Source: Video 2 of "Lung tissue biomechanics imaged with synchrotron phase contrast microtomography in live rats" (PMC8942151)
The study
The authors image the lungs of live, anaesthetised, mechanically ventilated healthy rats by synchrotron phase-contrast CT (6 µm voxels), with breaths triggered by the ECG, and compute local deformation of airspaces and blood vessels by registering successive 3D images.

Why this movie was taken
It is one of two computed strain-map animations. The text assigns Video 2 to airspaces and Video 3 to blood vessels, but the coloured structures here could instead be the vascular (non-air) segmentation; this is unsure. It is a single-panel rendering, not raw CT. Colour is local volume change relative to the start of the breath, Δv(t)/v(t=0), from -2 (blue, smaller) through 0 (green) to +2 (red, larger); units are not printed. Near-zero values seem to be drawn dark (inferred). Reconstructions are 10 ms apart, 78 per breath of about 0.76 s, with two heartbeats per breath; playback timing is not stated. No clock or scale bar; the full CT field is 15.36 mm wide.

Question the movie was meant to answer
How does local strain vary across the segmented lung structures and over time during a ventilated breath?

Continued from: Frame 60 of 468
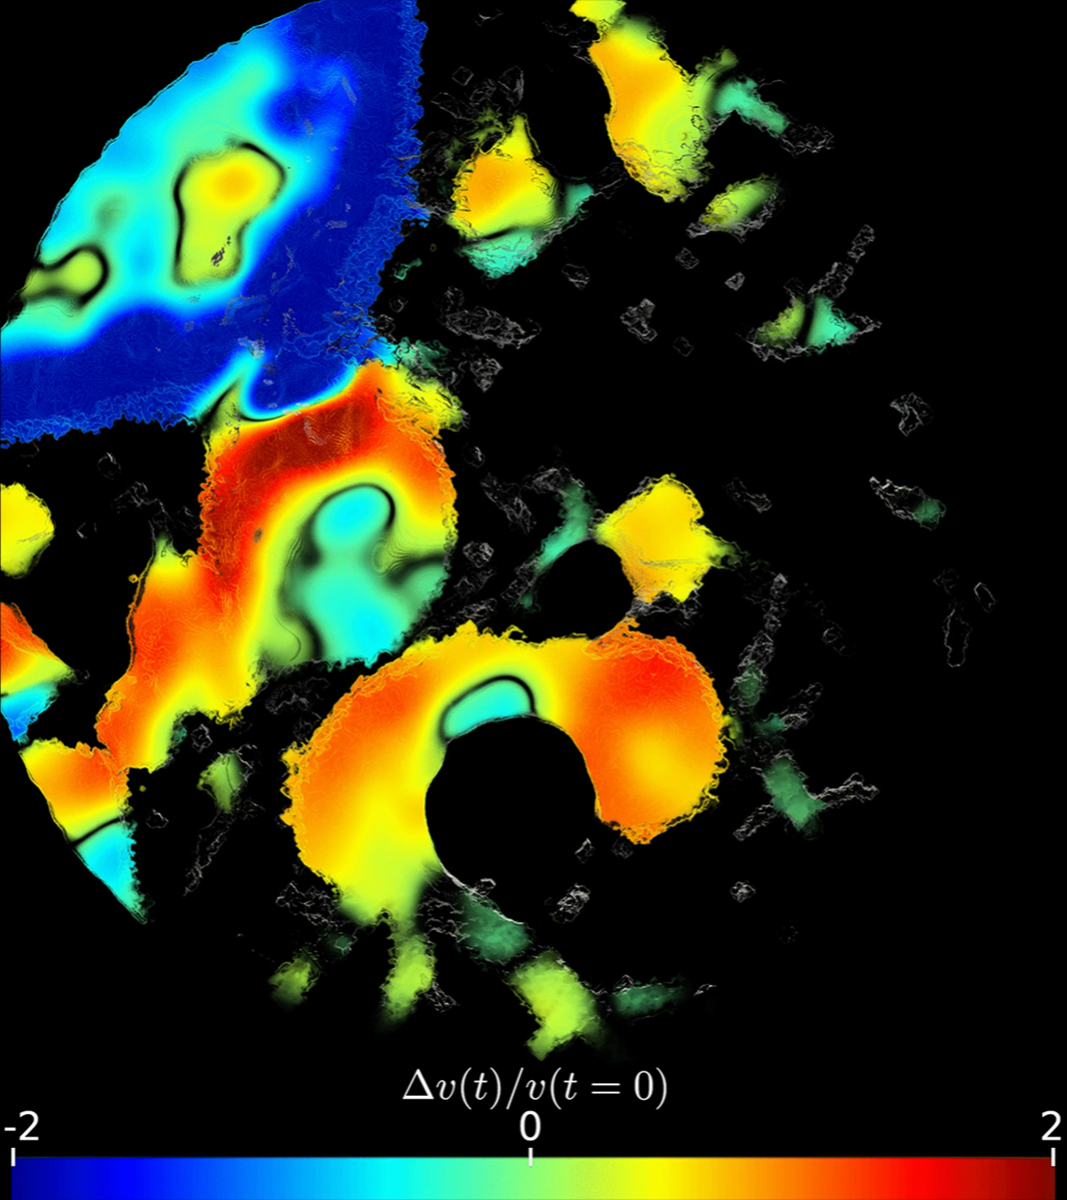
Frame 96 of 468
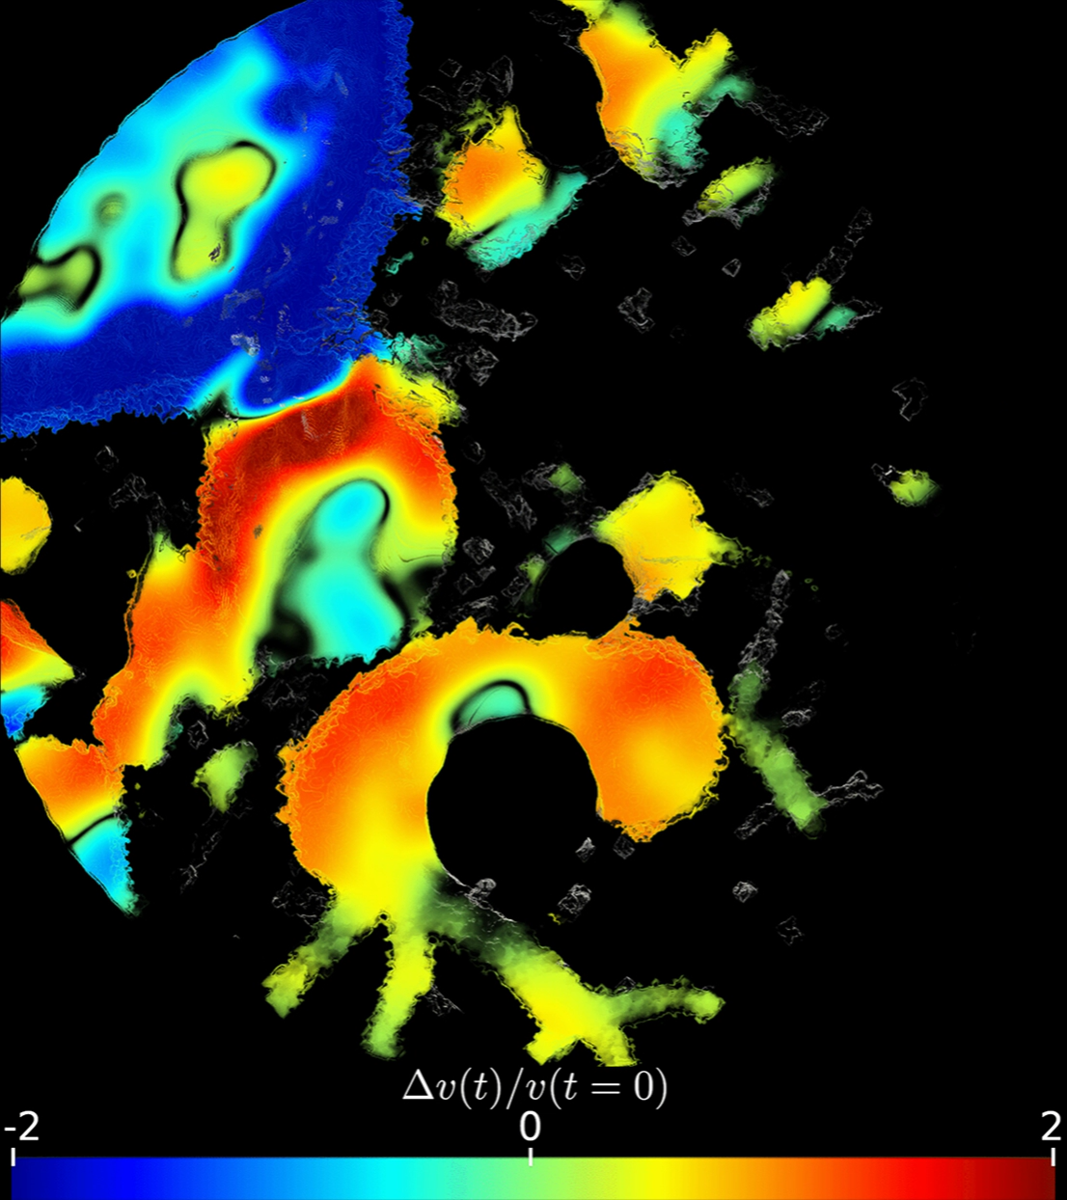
The arterial pulse probably passes its peak while filling spreads outward to small branches. The far arm of the crescent is fullest at about 120 ms, when its CT cross-section is nearly 1.5 times the starting value, and then begins to fall, as does the vessel beside the smaller bronchus. The heart's border reaches its deepest retreat, about 1.1 mm, near 140 ms and stays there. The heart-side arm keeps gaining instead, so the two arms now follow different courses, as an artery past its systolic peak and a vein still filling would.

Over the same 60 ms, the branch below the bronchus and its side branch pass from mild loss through zero to gain, until they read as one expanding tree with the heart-side arm. A lateral branch and a far peripheral profile reverse the same way. These lower branches join the heart-side arm on CT, so they could be its venous tributaries filling. The companion airspaces also rise from about half to three quarters of their peak, so parenchyma pulling vessels open probably contributes. The bronchus barely changes calibre, and shrinking strips persist beside vessels near the heart, so the pull is uneven.

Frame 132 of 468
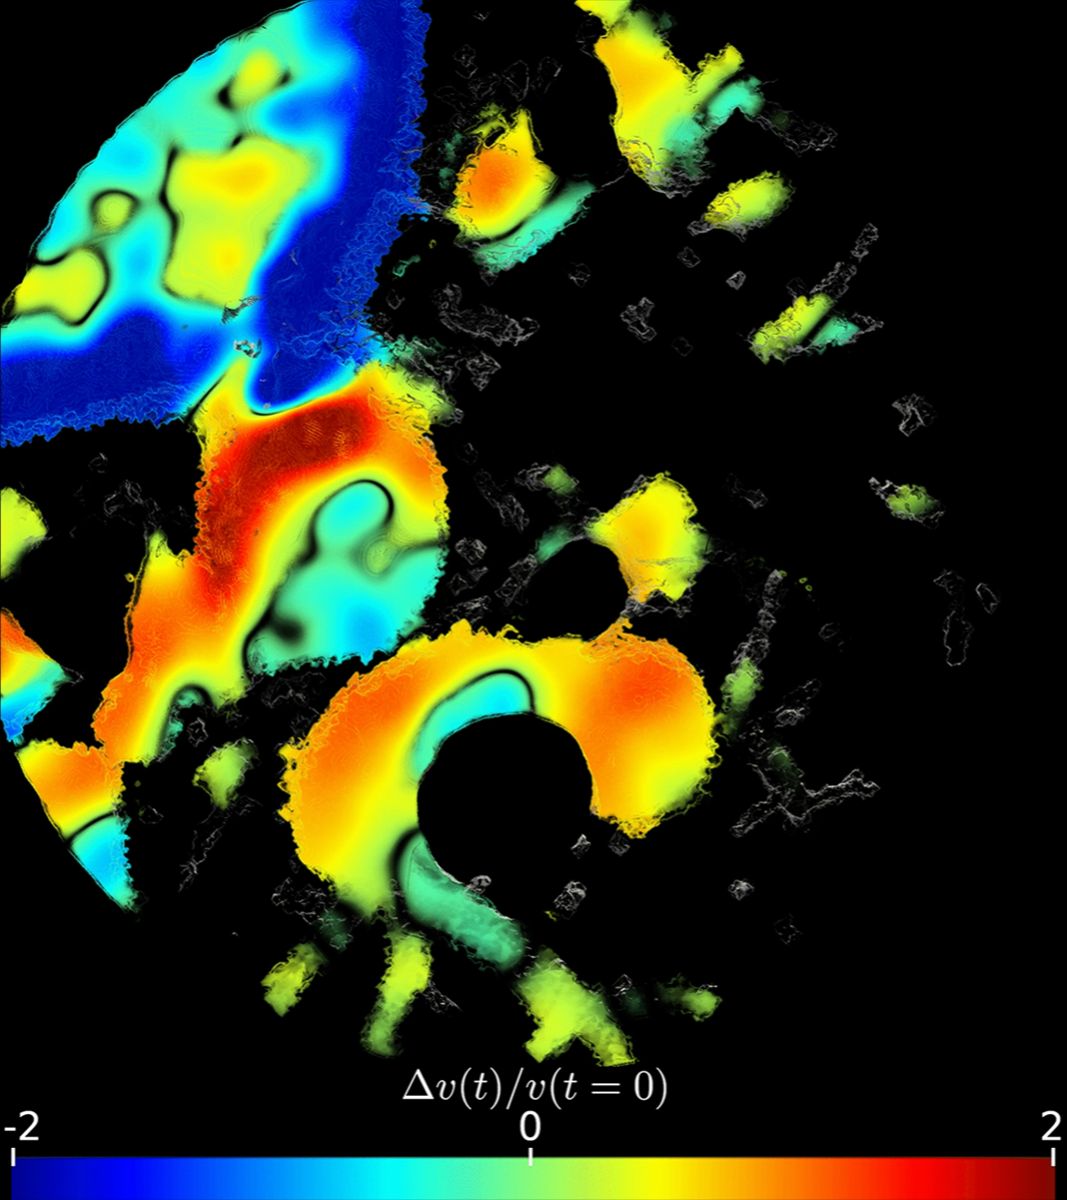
The heart turns around and probably begins to refill. Its border stays withdrawn until about 190 ms, then bulges back toward the lung by nearly 0.3 mm in 30 ms; its shrunken margin thins as the enlarged interior spreads, and nearby vessels shift outward with it. A turnaround near 200 ms is plausible for a beat of roughly 380 ms.

The heart-side arm around the bronchus loses gain as this happens, and its CT cross-section falls by about an eighth between 180 and 220 ms. Its base and the branch below cross from expansion to mild loss, and the lateral branches fade toward baseline. A vein emptying into the relaxing heart would do this; in human pulmonary veins, forward flow in early diastole follows ventricular relaxation and opening of the inflow valve (PMC3106771). The far arm declines more gradually, without a matching step, as arterial run-off would.

A strip of compression grows along the bronchus wall, but the airway's CT calibre shows no clear widening, so inflation pressing the airway outward is not supported. Traction released by the returning heart could contribute to the branch changes. The rim of the rounded structure keeps its gain.

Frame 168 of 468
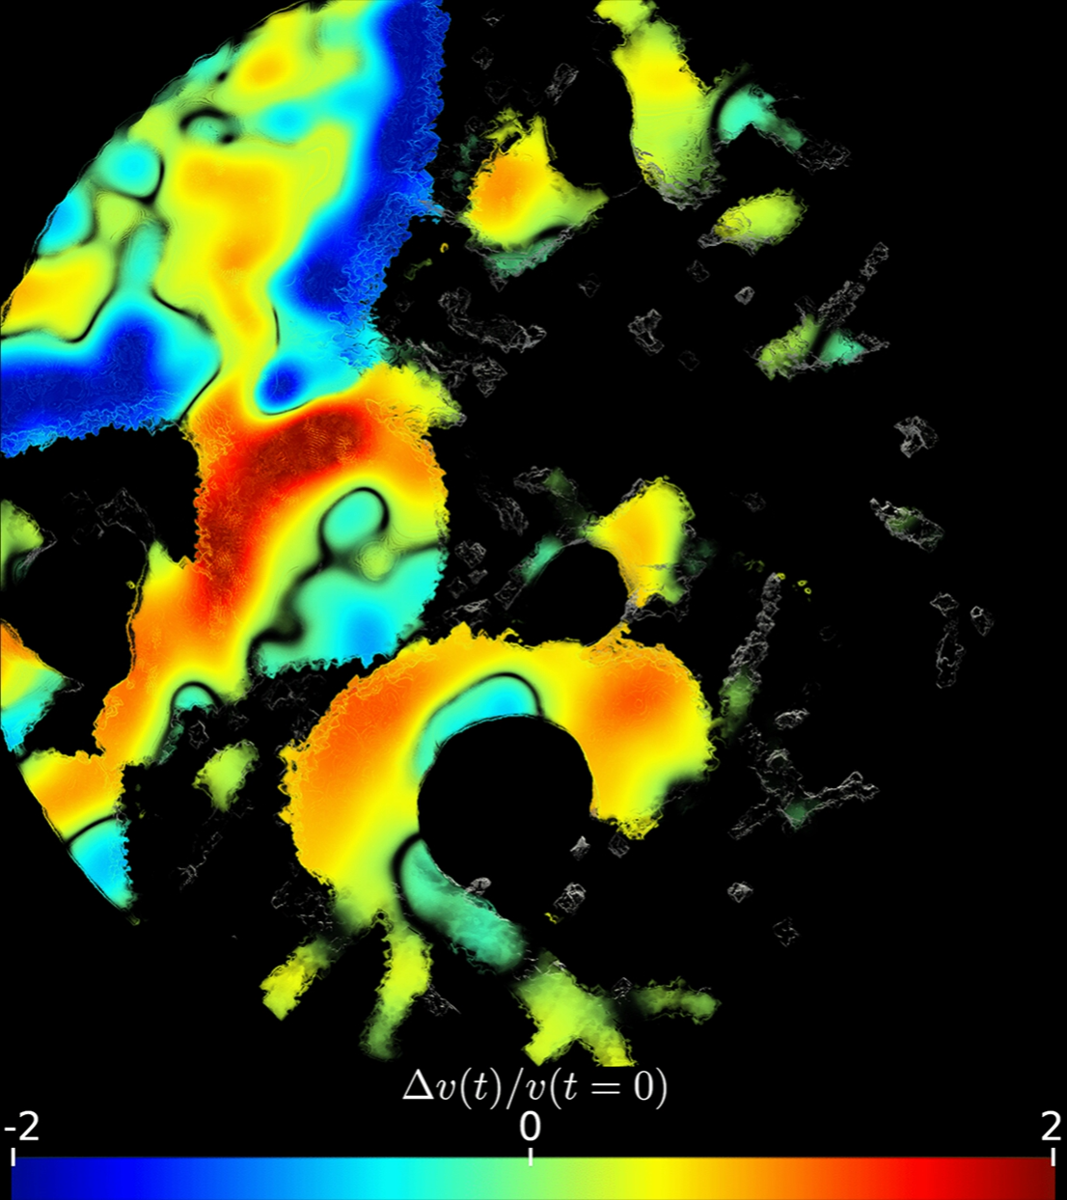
The heart continues to refill over about 60 ms, quickly at first and then more slowly. Its border advances a further 0.45 mm toward the lung, most of it by about 250 ms, its shrunken margin narrows, and its expanded interior merges through a corridor with the swollen rim of the rounded structure. Nearby vessels and more distant profiles shift outward too, as tethered lung would.

The vessels do not all follow the heart back. The heart-side arm stops emptying near 240 ms and then gains a little, as a vein filling from the lung faster than the heart takes blood would. The far arm goes on declining slowly, and the vessel beside the smaller bronchus narrows slightly, both consistent with arterial run-off. The vessel next to the heart loses gain at its core while the compressed strip beside it shrinks toward baseline, so relief there is local.

The rim of the rounded structure stays near its peak. An atrium or great vein that stays filled through early diastole fits this better than an artery distended by ejection. The corridor crosses tissue with no visible boundary on CT, so registration smoothing could create it.

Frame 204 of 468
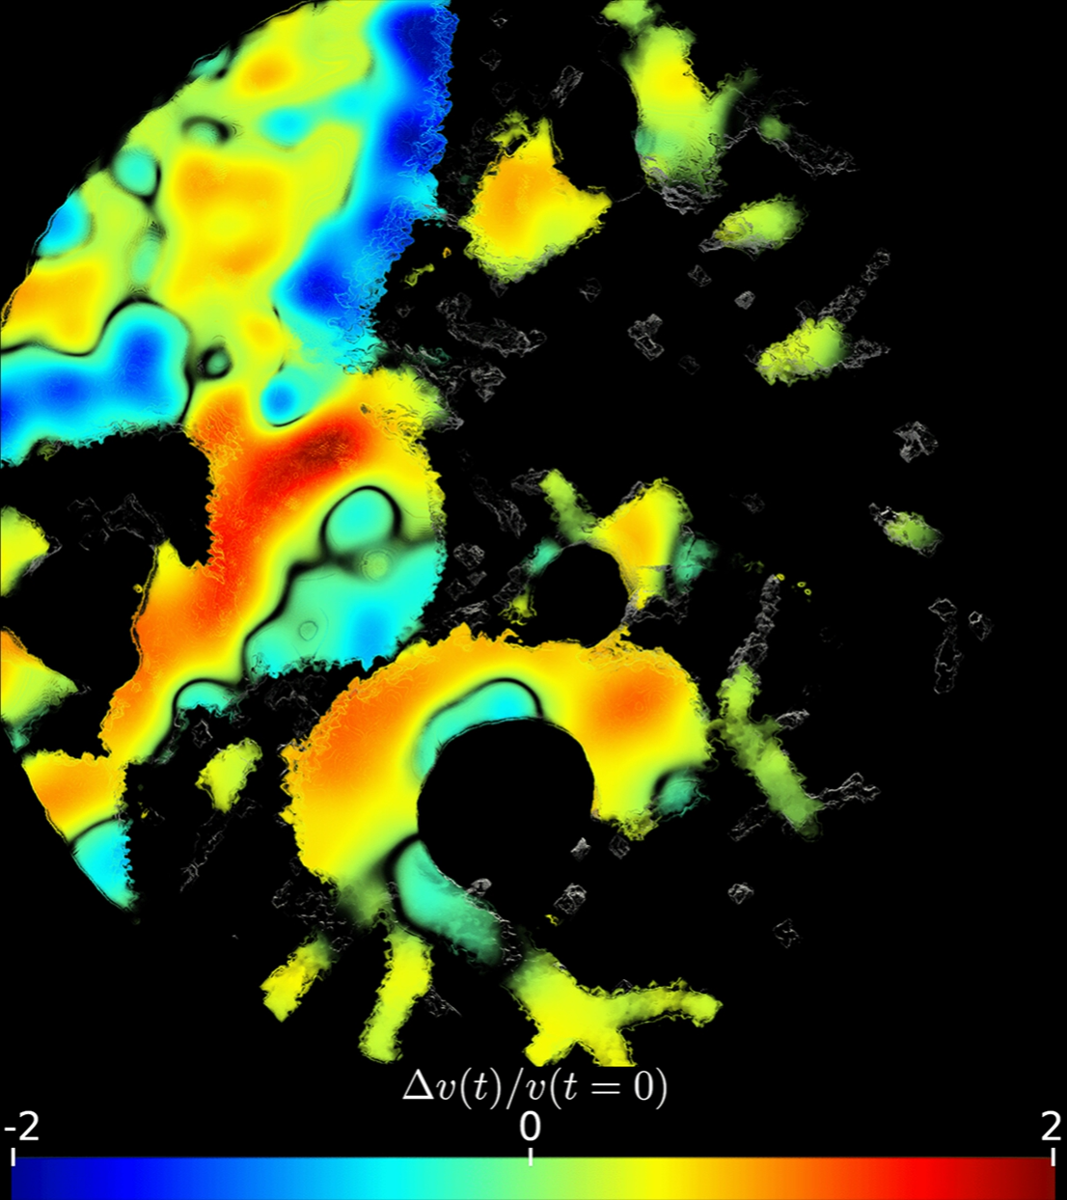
Late-diastolic emptying of the atrium has probably begun. The heart's margins recover slowly for about 50 ms, then much faster in the last 10 ms step, while its lung border advances by less than 0.1 mm. The rim of the rounded structure, which had stayed swollen, gives up part of its peak in the last two steps, and the heart-side arm begins to fall in the last one. Slow filling ended by atrial contraction would link these changes, if the rounded structure is an atrium or vein emptying into the heart. Relaxation of a stretched shared boundary, or its registration, would look similar.

Small branches do the opposite: those below the bronchus enlarge, and a peripheral branch changes from near baseline to clear gain. In humans, pulmonary venous flow often reverses during atrial contraction (PMC3106771), so blood pushed back into tributaries is one explanation. Inflation is a weaker one for the final change, because the companion airspaces pass their peak at about 320 ms and start to ease. The far arm only continues its slow decline, and the bronchus keeps its calibre.

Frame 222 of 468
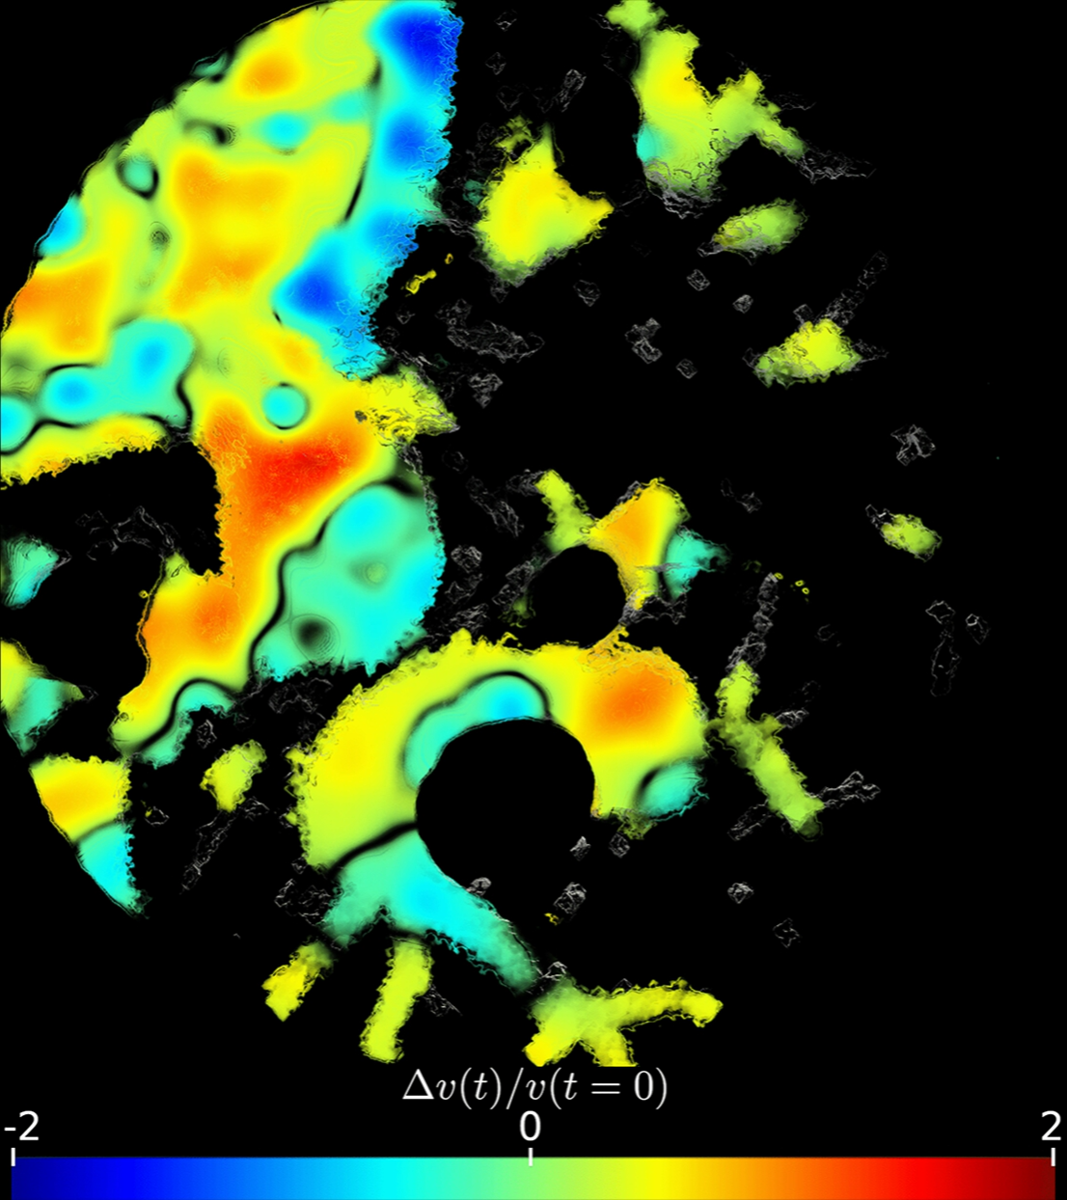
The central vessels empty further just before the next beat. Over about 30 ms, the heart loses much of its remaining marginal deficit and edges about 0.13 mm toward the lung, while the rim of the rounded structure and the vessel beside the heart give up gain. The heart-side arm around the bronchus falls steadily, by about a tenth of its CT cross-section, and its base beneath the bronchus deepens its loss. A vein emptied by atrial contraction, perhaps helped by its own muscle, fits this; rat pulmonary veins carry sleeves of cardiac muscle (PMC8773798). Pressure from the refilled heart could squeeze these vessels similarly.

The far arm does not join that fall but keeps its slow decline. Only a core of strong gain remains, with loss at its tip, and its CT cross-section is within about a tenth of where it started. That is the course of an artery running off through diastole.

Small distal branches mostly keep their gain, and the bronchus hardly changes. At about 370 ms the airspaces are still near full expansion on the companion map, so inflation pulling on these outer branches probably holds some of that gain.

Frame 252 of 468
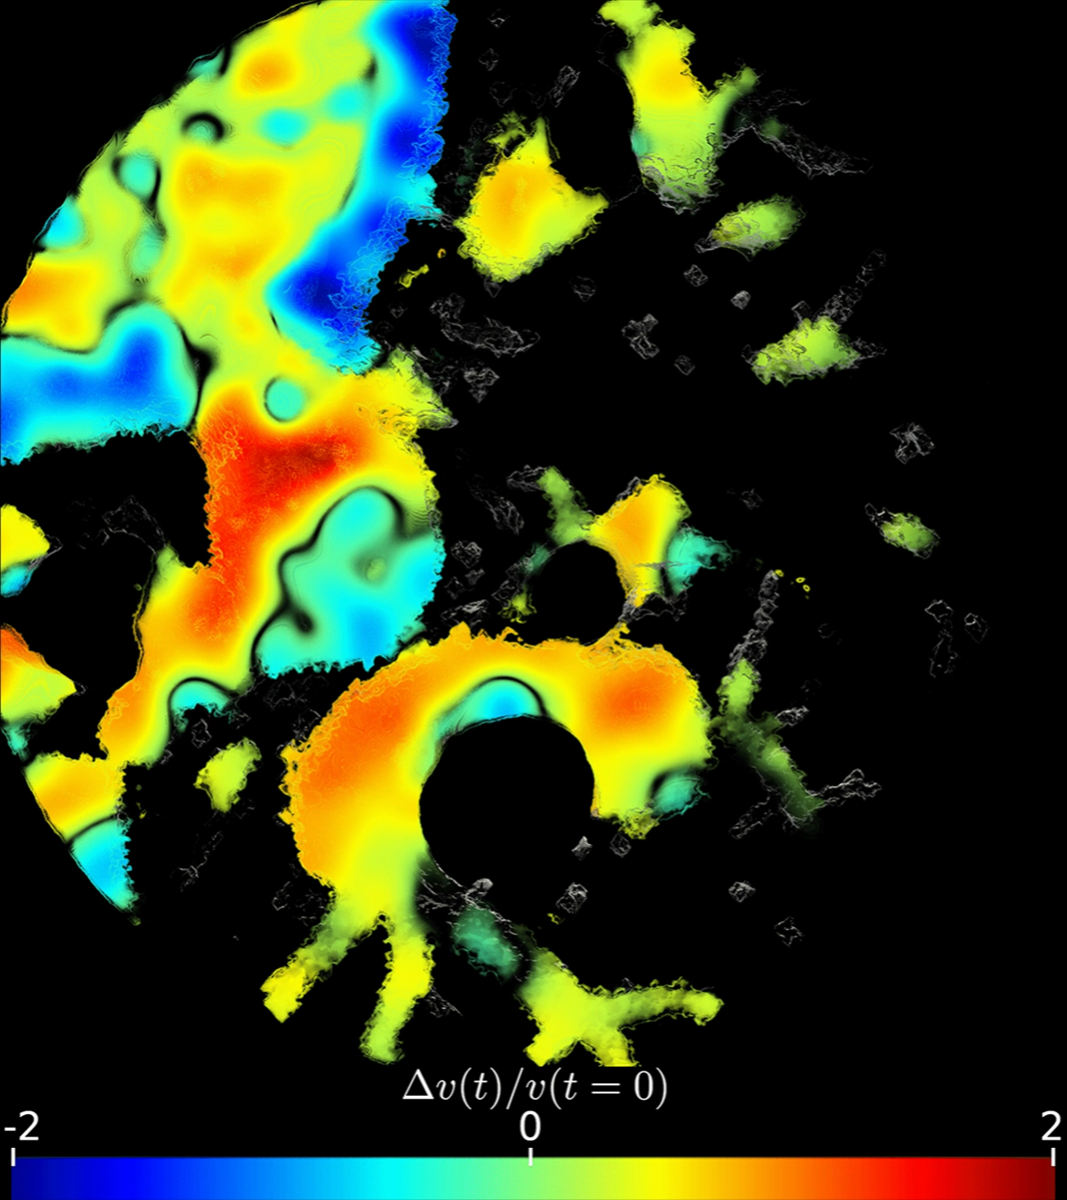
The veins refill and then the second heartbeat of this breath probably begins. After a step of little change, the heart-side arm swells sharply within about 20 ms, gaining nearly a fifth of its CT cross-section by 400 ms, and its base beneath the bronchus flips from loss to gain. The heart's border has barely started to draw away by then, so ejection is an unlikely cause; an atrium relaxing and letting its veins refill fits better. Only in the last step, near 420 ms, does the far arm turn from its long decline to gain, as an artery receiving the new ejection would. The first beat showed the same order about 380 ms earlier: the heart-side arm first, the far arm some 30 ms later.

The heart deepens its marginal deficits over about 40 ms and its border retreats by about 0.14 mm. The rim of the rounded structure regains strength gradually, as an atrium or vein filling during systole could, though shared-boundary stretching could too. The lower small branches keep their gain, while the lateral one fades toward baseline, so the beat doesn't expand distal vessels uniformly.

